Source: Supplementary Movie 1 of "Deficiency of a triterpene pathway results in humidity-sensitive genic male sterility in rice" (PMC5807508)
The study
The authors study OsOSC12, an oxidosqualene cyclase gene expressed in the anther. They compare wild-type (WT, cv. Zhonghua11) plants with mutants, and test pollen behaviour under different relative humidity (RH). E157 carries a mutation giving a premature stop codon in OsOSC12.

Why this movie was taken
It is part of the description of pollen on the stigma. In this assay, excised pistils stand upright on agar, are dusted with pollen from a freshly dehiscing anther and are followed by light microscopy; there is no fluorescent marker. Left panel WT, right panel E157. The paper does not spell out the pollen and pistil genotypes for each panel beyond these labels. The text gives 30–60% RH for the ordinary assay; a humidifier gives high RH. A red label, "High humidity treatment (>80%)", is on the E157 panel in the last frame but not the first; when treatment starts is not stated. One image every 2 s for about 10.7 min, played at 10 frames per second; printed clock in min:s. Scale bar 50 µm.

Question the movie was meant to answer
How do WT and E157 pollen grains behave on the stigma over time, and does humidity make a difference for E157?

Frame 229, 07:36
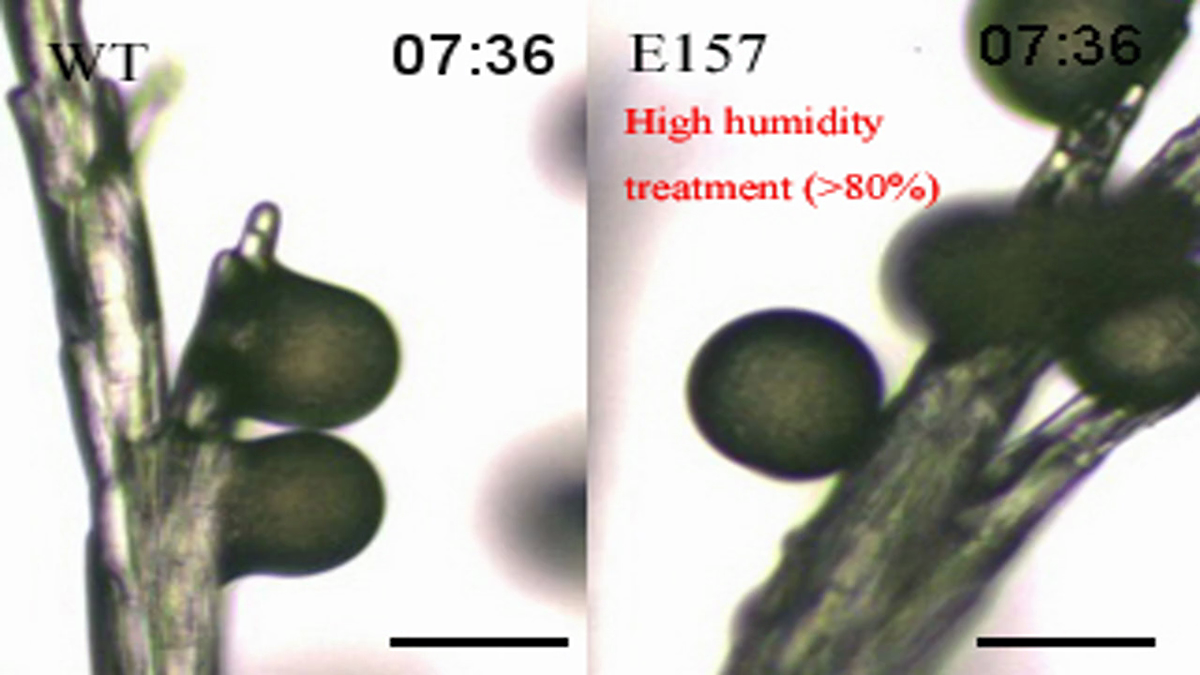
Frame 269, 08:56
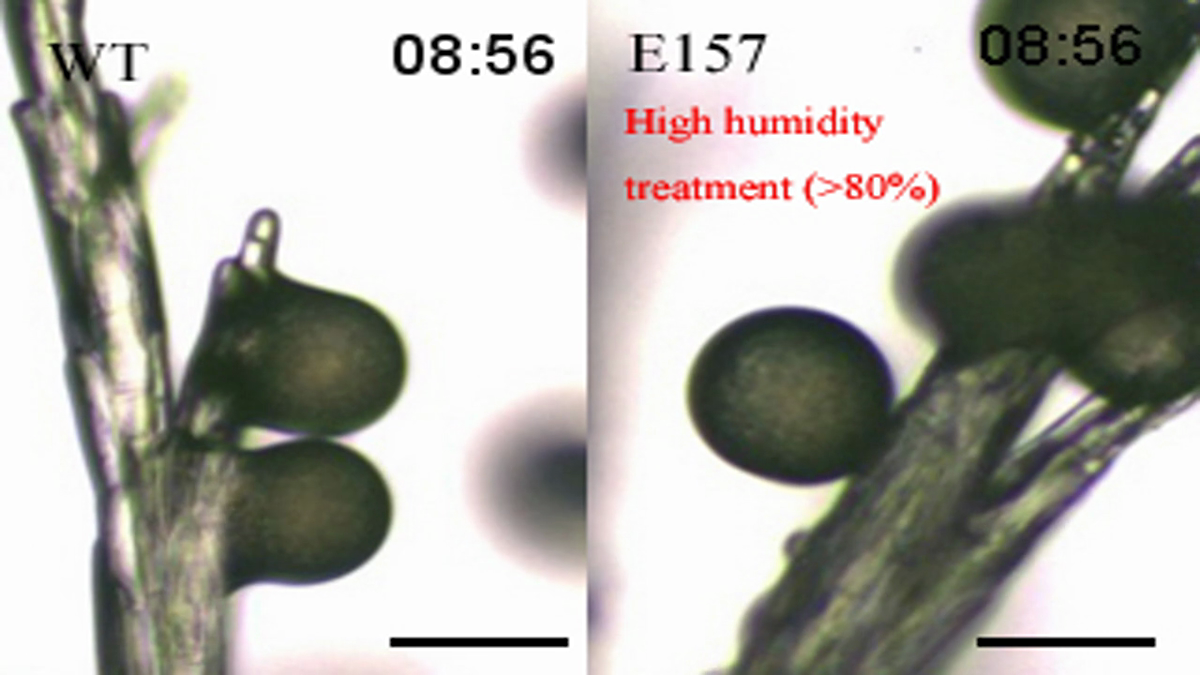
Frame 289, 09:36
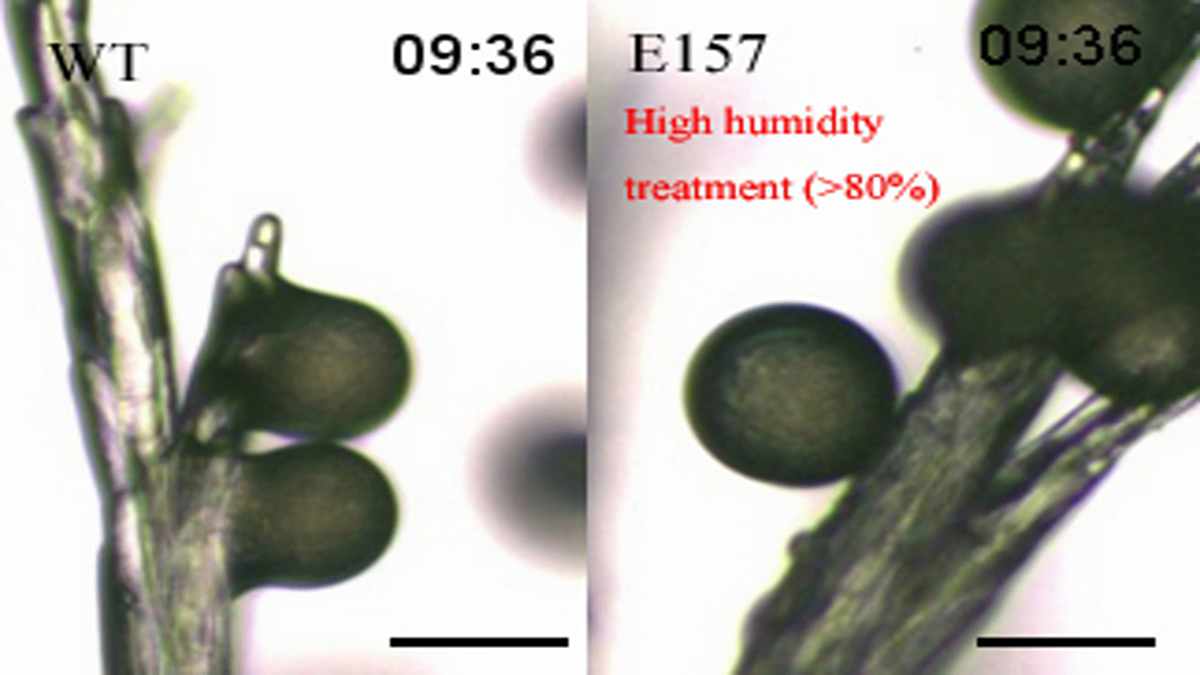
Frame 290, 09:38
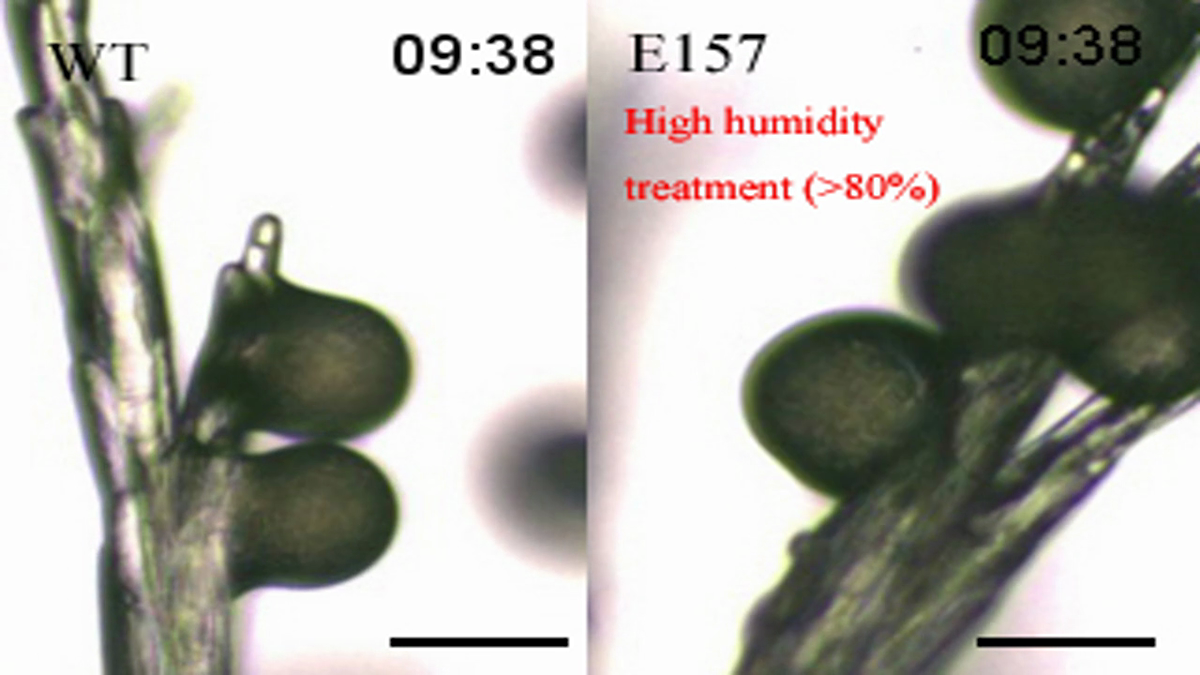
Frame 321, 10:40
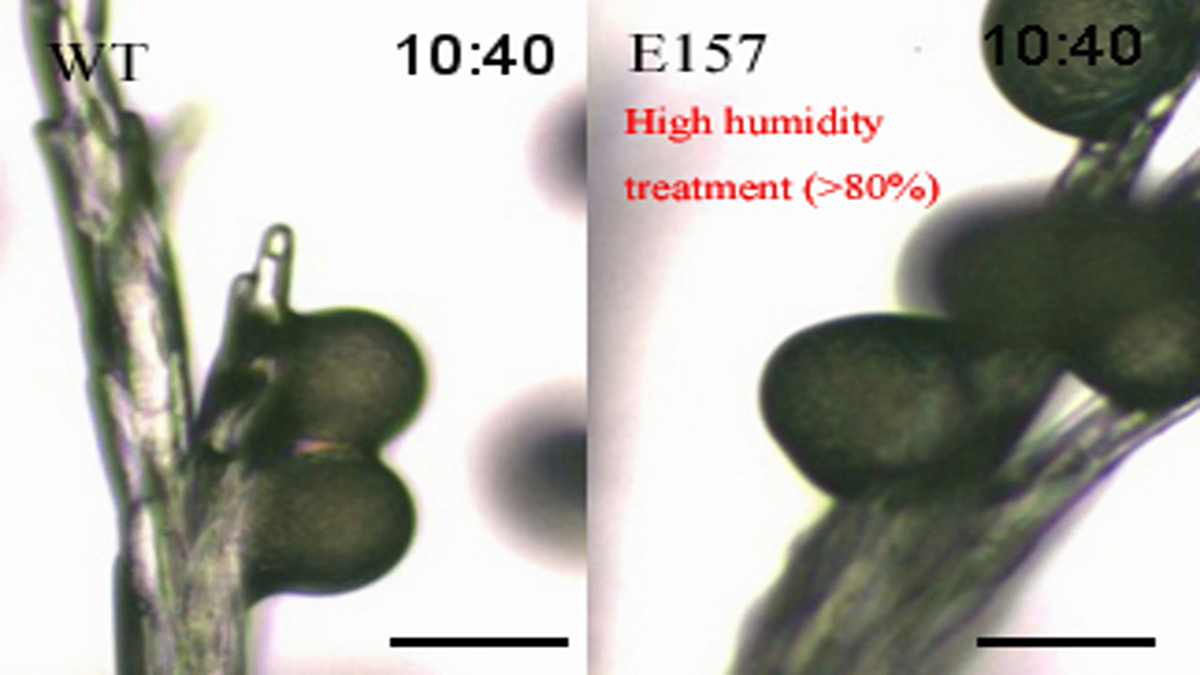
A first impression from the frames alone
E157 makes a broad seat in one abrupt step, minutes after its volume has recovered. Seen: the grain is round and full on a narrow contact from 07:34. Within one 2 s interval (09:36 to 09:38) it jumps onto a branch that stays still, its inner arc moves to the stigma side, and a flared flank forms and broadens. The upper WT grain made a similar quick swing onto its papilla near 00:30, without a humidity label. Inference: the mutant may keep latent coupling ability that humidity unlocks after a delay, for example by making its coat fluid, allowing exudation or building a surface film. Hydration and coupling would then be two separable steps. A capillary jump on condensed water alone would look the same. This is one grain.

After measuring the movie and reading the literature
Rehydrated mutant rice pollen snaps late onto stigma
One re-wetted mutant rice pollen grain sat swelling on the stigma for at least two minutes and then moved onto it in a single two-second step, much as one normal grain did far earlier, but condensed water nearby could have caused it.

What cannot be tested comes first: this movie has no stain, bead or coat-stripped control, so it cannot say what liquid moved the grain. The claim kept is about 1 of 1 scorable mutant grain in one movie.

When a rice pollen grain lands on a stigma it is first caught, then within about 20 s it settles. OsOSC12 mutant grains (E157) dry out before settling; the source paper reports that humid air restores shape and adhesion, citing this movie.

The jump is real. Between 09:36 and 09:38 the lower E157 grain moved about 71 px, roughly 20 um, in one interval. Change in its window was 64 grey levels against a median of 2, while the branch and the independent WT panel were still. The same tests detect the movie's scene changes at 179-180 and 228-229. One of two WT grains makes a comparable jump, 89 px, at 00:28-00:30; the other appears to settle gradually by eye.

The description needs correcting. The grain was not waiting at a recovered volume: its outline was about 1.2 times its starting area at 07:36 and 1.38 times just before the jump, still rising. Its contact was moderate, about 21 to 25 um. The broad seat partly overlaps a defocused neighbour, and the clear lower flank hardly widens later. The delay is secure only for the uncut 120 s.

Rice pollen is known to exude fluid, then rock and slide into place over 14.5 +/- 9.4 um (PMC12008421). The jump fits that distance, so the likeliest reading is this ordinary step, delayed. Against it, published grains move after about 23 s while losing volume; this one was swelling, and no exudate was seen beforehand. Another E157 grain looks broadly based by about 06:44, so the delay may not be general.

Condensed water is nearly as likely. Drops stand on the stigma at 06:10-06:44 and 07:22-07:34, and a bead appears on this branch at 08:50, 48 s before the jump. No drop is seen reaching the grain, and earlier drops did not seat it. Swelling to a tipping point is also possible. Residual coat made fluid is least favoured, because coat material is missing in E157.

The paper draws a direct arrow from rehydration to adhesion; delay, abruptness and condensation are absent from what was read. This is one new case of a known movement. Condensation-free filming with beads or coat-stripped grains would decide the cause.

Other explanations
1. Capillary capture by condensed water alone, about 38%. For: large clear drops on stigma and branches at 06:10-06:44 and 07:22-07:34; a round bead appears on this branch just below the grain between frames 265 and 266 (08:48-08:50) and persists to the jump. Against: no drop is seen touching the grain at 288-289, and the earlier drops did not make this grain jump. The deciding test (beads or coat-stripped grains, no condensation) cannot be run here.
2. Mechanical tipping, about 10%: swelling to 1.38 times starting area shifts a pinned contact until it slips, or the neighbour's liquid film catches the grain (upper flank merges with it). For: contact creep and swelling. Against: almost no edge movement in the last frames before the jump.
3. Osmotic rupture with cytoplasm acting as glue, about 4%. For: over-swelling, pale patch. Against: no collapse; inscribed radius 92.4 px before, 99.7 just after, 94.9 at the end (later values may include branch).
4. Splice, refocus, stage knock or air puff, about 3%. Branch and WT panel are still and the clock is continuous; a puff moving only the grain cannot be excluded.
5. Residual coat made fluid by humidity: untested; the paper reports coat material missing between tectum and nexine in E157, which weakens it.

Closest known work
Nearest: PMC12008421 (opened, passages), 'Roly-poly toy' motion in rice. Same: exudation, sudden rolling and sliding, foot-like seat; 19 s to exudation, 23 s to motion, 14.5 um, 32.7 deg. Differs: cv. Koshihikari normal pollen, volume falling, no mutant or rehydration in the passages read. Left as new: only the lateness of such a move in one rehydrated, swelling E157 grain.
PMC5807508 (opened), the source: same grain and movie, adhesion restored by humidity; no kinetics after rehydration.
PMC7465243 (opened, passages) and PMC12346373 (opened, passages), reviews: humidity-sensitive sterility of ososc12, osgl1-4, hms1; no delayed seating in passages read.
PMC6435648 (abstract only): capillary adhesion of pollen fluids, dandelion; analogue only.
Yu et al. 2019 (rice alkane mutant, adhesion and hydration): seen as a citation; not found in search, not read, so it could contain a closer result.

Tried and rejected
Ellipse fitting fails after the jump (frame 290: 13 points, meaningless area) and is not used there. A seat-width metric jumps to 185 px but its upper end is an arbitrary column after the grain merges with the neighbour; discarded. The bright-core centroid was too noisy for rotation. The bead metric steps from 2912 to 3267 dark px at 265-266 but also falls from 3564 at frame 229 as the branch and focus drift; only the visible bead is cited. Upper E157 grains could not be timed: defocus at 202 and cut at 228-229. Two early scripts failed (a check memory, a check no output); a check segmented only to frame 157. Not done: tracking of the lower WT grain, zoom check across cuts, pocket brightness before the jump.

